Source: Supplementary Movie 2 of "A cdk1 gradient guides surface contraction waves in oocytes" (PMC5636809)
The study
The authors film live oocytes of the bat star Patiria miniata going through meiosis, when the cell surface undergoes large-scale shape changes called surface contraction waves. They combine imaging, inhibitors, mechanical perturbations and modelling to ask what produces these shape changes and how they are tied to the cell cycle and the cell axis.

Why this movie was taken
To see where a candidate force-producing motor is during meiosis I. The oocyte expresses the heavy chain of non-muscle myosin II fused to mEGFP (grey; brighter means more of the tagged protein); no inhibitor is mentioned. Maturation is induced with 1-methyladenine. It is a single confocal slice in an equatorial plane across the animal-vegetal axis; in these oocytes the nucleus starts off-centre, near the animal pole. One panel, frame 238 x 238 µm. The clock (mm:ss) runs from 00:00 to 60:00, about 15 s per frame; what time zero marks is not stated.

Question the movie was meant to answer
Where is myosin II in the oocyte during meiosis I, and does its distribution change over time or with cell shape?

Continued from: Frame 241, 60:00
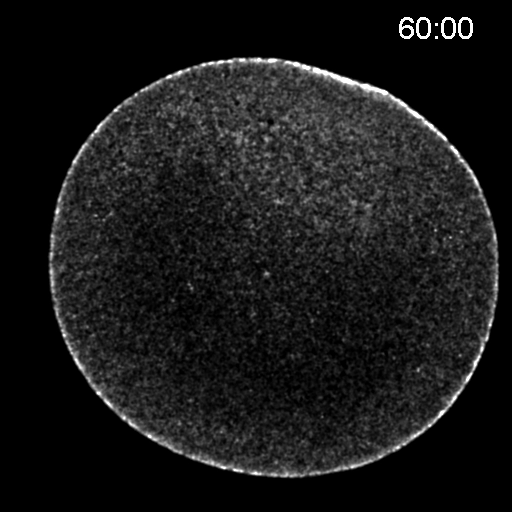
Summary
Myosin II pulls on cortical actin, and in other work on these oocytes Cdk1–cyclin B restrains its Rho-dependent recruitment until meiosis I ends. At 00:00 the immature oocyte carries a strong, continuous cortical myosin shell. The shell fades first on the animal side, as the germinal vesicle breaks down at about 04:45–05:45, and later vegetally. Myosin floods the former nucleus, which then mixes slowly with yolky cytoplasm. From about 13:00 to 44:00 the cortex stays weakly loaded and the outline nearly constant, except that a local animal arc grows slowly from about 18:00.

At about 45:00–47:15 the vegetal cortex reloads and flattens. The front then climbs both flanks at very roughly 0.5–0.7 µm per second. As it crosses the equator the cell lengthens by about 10 µm along its animal–vegetal axis and narrows by as much. It reaches the animal pole at about 52:30 and concentrates there by 55:15, where the surface flattens. Cytoplasm shifts toward the animal pole, reverses between about 49:30 and 51:30, moves vegetally, then partly returns. By 60:00 the wave is subsiding, with a myosin-rich animal patch but no polar body in this slice.

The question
Myosin II is mainly cortical, with a cytoplasmic pool and temporary enrichment in the former nucleus. Its distribution changes with time and cell shape. The cortex is loaded at 00:00, largely depleted at 13:00, weak except for the animal arc at 40:45, reloaded vegetally at 47:15, strongest on the flanks at 51:45 and concentrated at the animal pole from 53:00 to 55:15. Flattening or narrowing accompanies each newly loaded region, but the full shell at 00:00 surrounds a round cell, so abundance alone does not predict shape. The movie answers the location question clearly for this one oocyte and slice. It answers only partly how myosin relates to shape: activity, Cdk1 and Rho are unlabelled, and cause is untested.

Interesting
1. The animal cortex recruits myosin from about 18:00, more than 25 minutes before the wave, and loses about half of it by 51:00. This suggests separate, probably spindle-linked control. The authors' RhoA-reporter oocyte shows no such arc before its wave, so Rho may not drive it. I am confident of the arc, but not of the spindle link. Image microtubules, myosin and a Rho reporter together, then displace the spindle.

2. Myosin in the former nucleus exceeds the cytoplasmic level and remains detectable beyond 50:00. Slow organelle mixing probably leaves more accessible volume there; weak binding is possible. Confidence is moderate. Compare inert fluorescent dextran, perform photobleaching recovery, and disrupt actin.

3. The cortex behind the wave keeps beaded myosin, and at 60:00 it is brighter than at 40:45. In the RhoA-reporter oocyte the wave is a pulse and the cortical signal returns to about its earlier level, so myosin probably outlasts active Rho; a new, higher baseline after Cdk1 falls is less likely but possible. I am fairly sure of the signal, but not of its cause. Image active Rho and myosin in one oocyte with phosphorylated myosin light chain, and hold Cdk1 high with non-degradable cyclin B.

